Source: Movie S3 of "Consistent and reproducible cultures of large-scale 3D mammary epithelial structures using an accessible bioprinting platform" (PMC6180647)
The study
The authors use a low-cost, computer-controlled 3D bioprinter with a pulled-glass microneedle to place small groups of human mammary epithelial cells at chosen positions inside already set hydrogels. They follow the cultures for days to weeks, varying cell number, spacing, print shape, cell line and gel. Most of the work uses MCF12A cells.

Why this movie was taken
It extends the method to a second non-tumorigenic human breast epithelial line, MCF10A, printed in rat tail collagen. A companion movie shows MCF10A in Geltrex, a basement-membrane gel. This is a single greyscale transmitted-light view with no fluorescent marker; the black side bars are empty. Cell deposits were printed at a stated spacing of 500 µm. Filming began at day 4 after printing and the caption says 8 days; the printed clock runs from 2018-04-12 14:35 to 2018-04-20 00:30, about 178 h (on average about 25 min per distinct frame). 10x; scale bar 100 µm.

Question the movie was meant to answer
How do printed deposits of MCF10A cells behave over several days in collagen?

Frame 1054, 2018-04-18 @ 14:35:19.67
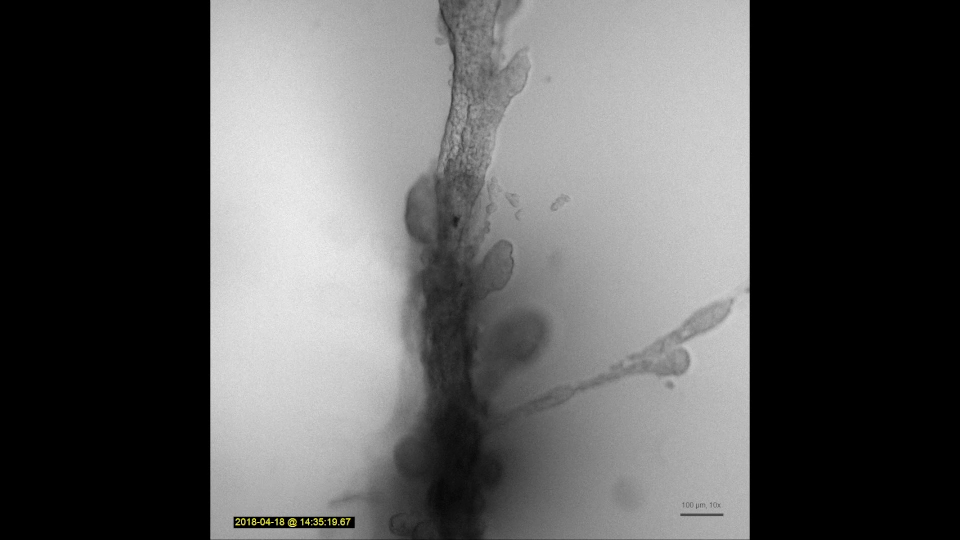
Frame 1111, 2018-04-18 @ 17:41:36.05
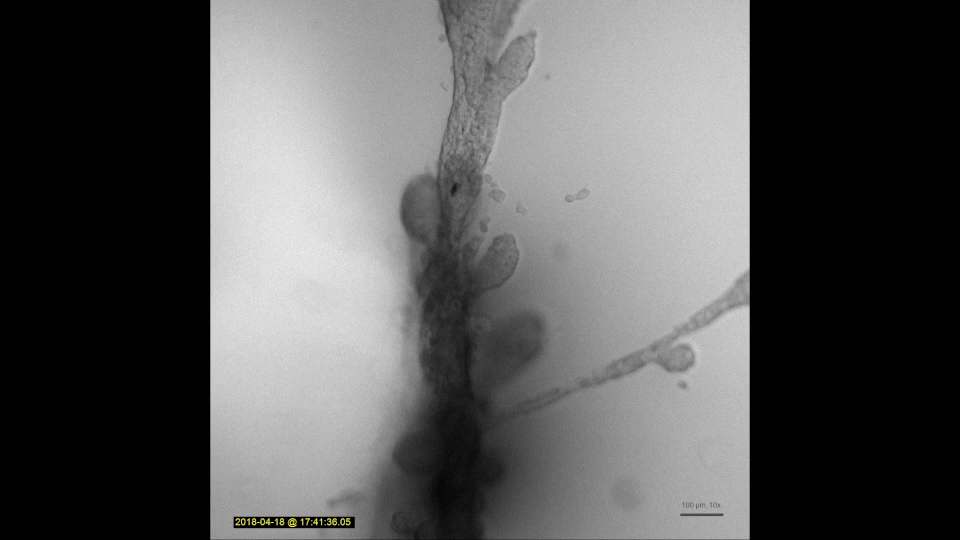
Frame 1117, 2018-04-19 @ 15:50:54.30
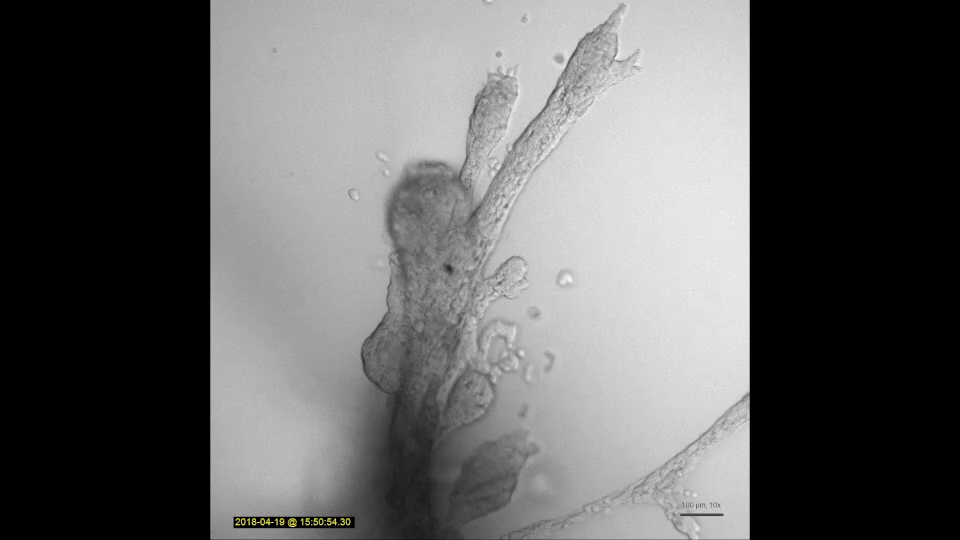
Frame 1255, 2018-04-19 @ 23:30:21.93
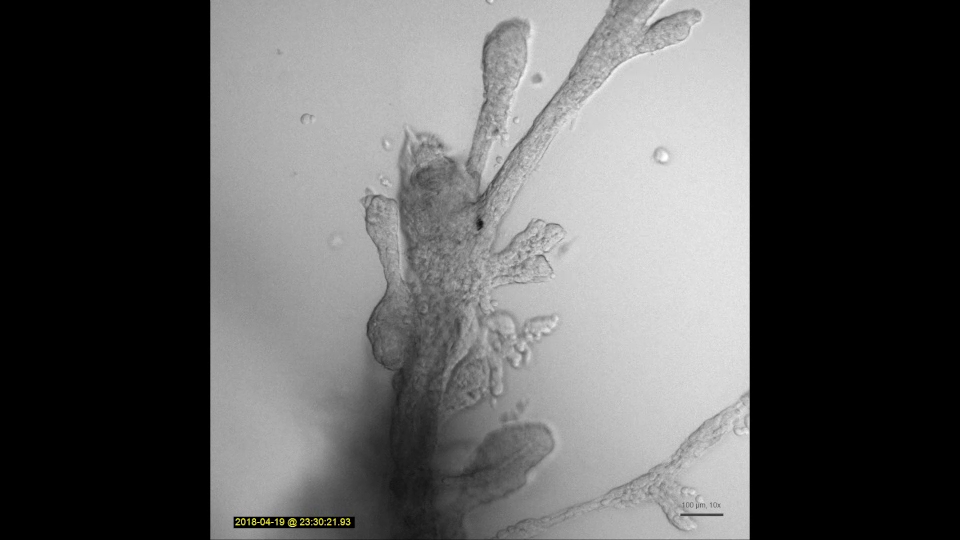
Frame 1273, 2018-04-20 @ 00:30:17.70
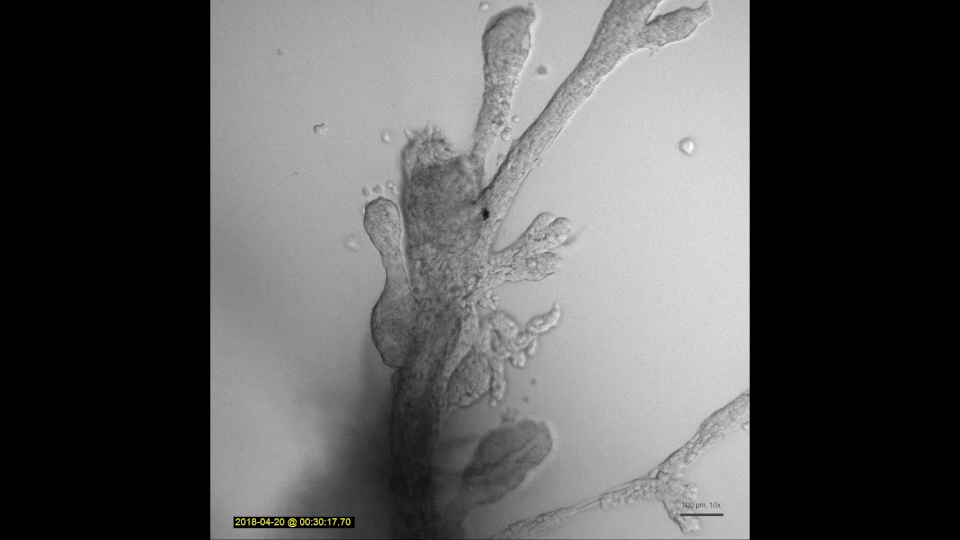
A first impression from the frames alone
A natural tracer shows directed flow inside the cord toward a branch base. The dark body moves along the cord at about 12–20 µm/h on 18 April. If it is the same body on 19 April, it goes on at a similar rate and reaches the base of the longest branch, while round buds on the cord's surface hold position. The cord interior therefore seems to move past its own flank. Cells could be streaming in a core that slides against a slower outer layer, or the body could be carried in a lumen or on the surface. The 22 h gap weakens the identity, but the steady direction before and after it is consistent.

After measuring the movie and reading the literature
Dark speck rides cells streaming into a branch
In one rod of human breast cells growing in collagen, a dark speck moved at roughly 20 micrometres an hour in the same direction as the texture beside it, toward a growing branch, while most side buds and the lower rod moved much less.

What cannot be tested comes first. There is one focal plane, no label and one cord, so neither a core sliding in a sheath nor the nature of the dark body can be decided here.

What is seen: on 18 April the body sits almost still as a diffuse band, becomes compact, and travels up the cord for about 210 µm, mostly at 23-25 µm/h. Four of 4 tracked buds move 16 pixels or less while the body moves about 100, so stage drift is excluded that day. On 19 April a similar body covers about 150 µm at 18 µm/h and stops at the base of the longest branch. That day buds and trunk also move by 5-7 µm/h, so its speed relative to them is nearer 12. Lining up the sessions leaves about 7 µm/h across the 22 h gap: the body paused, or it is another one.

The texture around the body moves too. Kymograph streaks run parallel to its track. With the body masked and fixed structure subtracted, 3 of 4 windows on 18 April show clear motion the same way; 6 of 6 scrambled sequences show none and reversed time flips the sign. On 19 April 5 of 5 windows agree in direction. The match is not tight. At a longer lag only 2 of 4 windows agree; without subtraction the signal is lost on 18 April; and on 19 April the texture slows from 29 to 11 while the body keeps 18. The body is best read as a loosely coupled passenger in a stream of cells feeding a branch. A lumen is possible (Fig 6d), and the stream may lie on the near face. The speed falls off to one side only.

One of three other movies agrees: in one MCF12A bridge in collagen the texture streams at 13-22 µm/h past a slower organoid. The other two were not measured.

The source passages read do not describe flow; mixed-colour prints imply cell transport. Axial streaming in mammary branches in collagen is already published at similar speeds, as are faster branch than stalk cells and forward advection in strands. What may be left is persistence: published branches reverse about every 108 min, while here one branch region, after 2 inward windows, flowed outward in 13 of 13 windows over about 20 h. Windows of 1.5 h could hide short reversals. A backward spread into the cord appears in 1 of 2 lanes and is not claimed. Sparse nuclear labels with optical sections would decide it.

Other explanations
1. Debris carried alone in a fluid lumen: about 12%. For: Fig 6d shows a hollow MCF10A section with loose cells; body and texture speeds are not locked. Against: neighbouring texture moves the same way; no sudden jumps in the track.
2. Moving cells on the near surface or in an overlying strand rather than inside (a geometry, compatible with the main reading): about 40%. For: static edges at y≈160-185 overlie moving streaks. Against: nothing decisive; untested.
3. Stage drift or gel movement as the whole cause: under 3% on 18 April; about a third of the 19 April speed is common drift or growth.
4. Focus change: under 3% for an 88 px compact displacement, although the early diffuse-to-compact change may be focus.
5. Different bodies on the two days: about 40%.

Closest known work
Nearest: PMC10903482 (opened), primary human mammary organoid branches in collagen: collective motion along the branch, mean about 0.14 µm/min (8 µm/h), maximum 0.7 µm/min (42 µm/h), reversing on average every 108 min, cells staying within one branch. Same: axial streaming and speed range. Left as possibly new: outward flow over about 20 h in a printed MCF10A cord, reaching into the parent cord.
PMC8115695 (opened): cohorts along branches at up to 1 µm/min, often reversing, but "persistent movements within whole branches" are also described, which narrows the novelty.
PMC10112963 (opened): mouse organoids, branch 8.8, cleft 7.4, stalk 6.8 µm/h; cites faster, more persistent cells at the elongation front and exchange with the body. Same gradient.
PMC11348062 (opened): advection-like forward flow in 3D invading strands, modelled at 0.05 µm/min (3 µm/h). Same: net forward flow feeding the tip.
PMC10300433 (not opened; search opening only): retrograde flow of lagging cells in embryonic mammary tips.

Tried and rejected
Plain patch PIV and plain co-moving correlation on 18 April: dominated by static cord edges and peak near zero. Correlation after removing the running mean was used instead; it has a step of 3.6 µm/h and under-reads slow motion (left bud). Its single-region low-signal controls (lower cord, buds) gave meaningless peaks at r 0.04-0.14, as expected when nothing moves. Stripe-wise shear fits: noisy, not relied on. The spot near (553,78) as a gel landmark: rejected, may be dirt in the optics; the later-session check failed on a missing frame. One trajectory over both days: rejected as unproven. Core-sheath slip: not testable with one focal plane. Backward-spreading recruitment: 1 of 2 lanes, not kept as a finding.

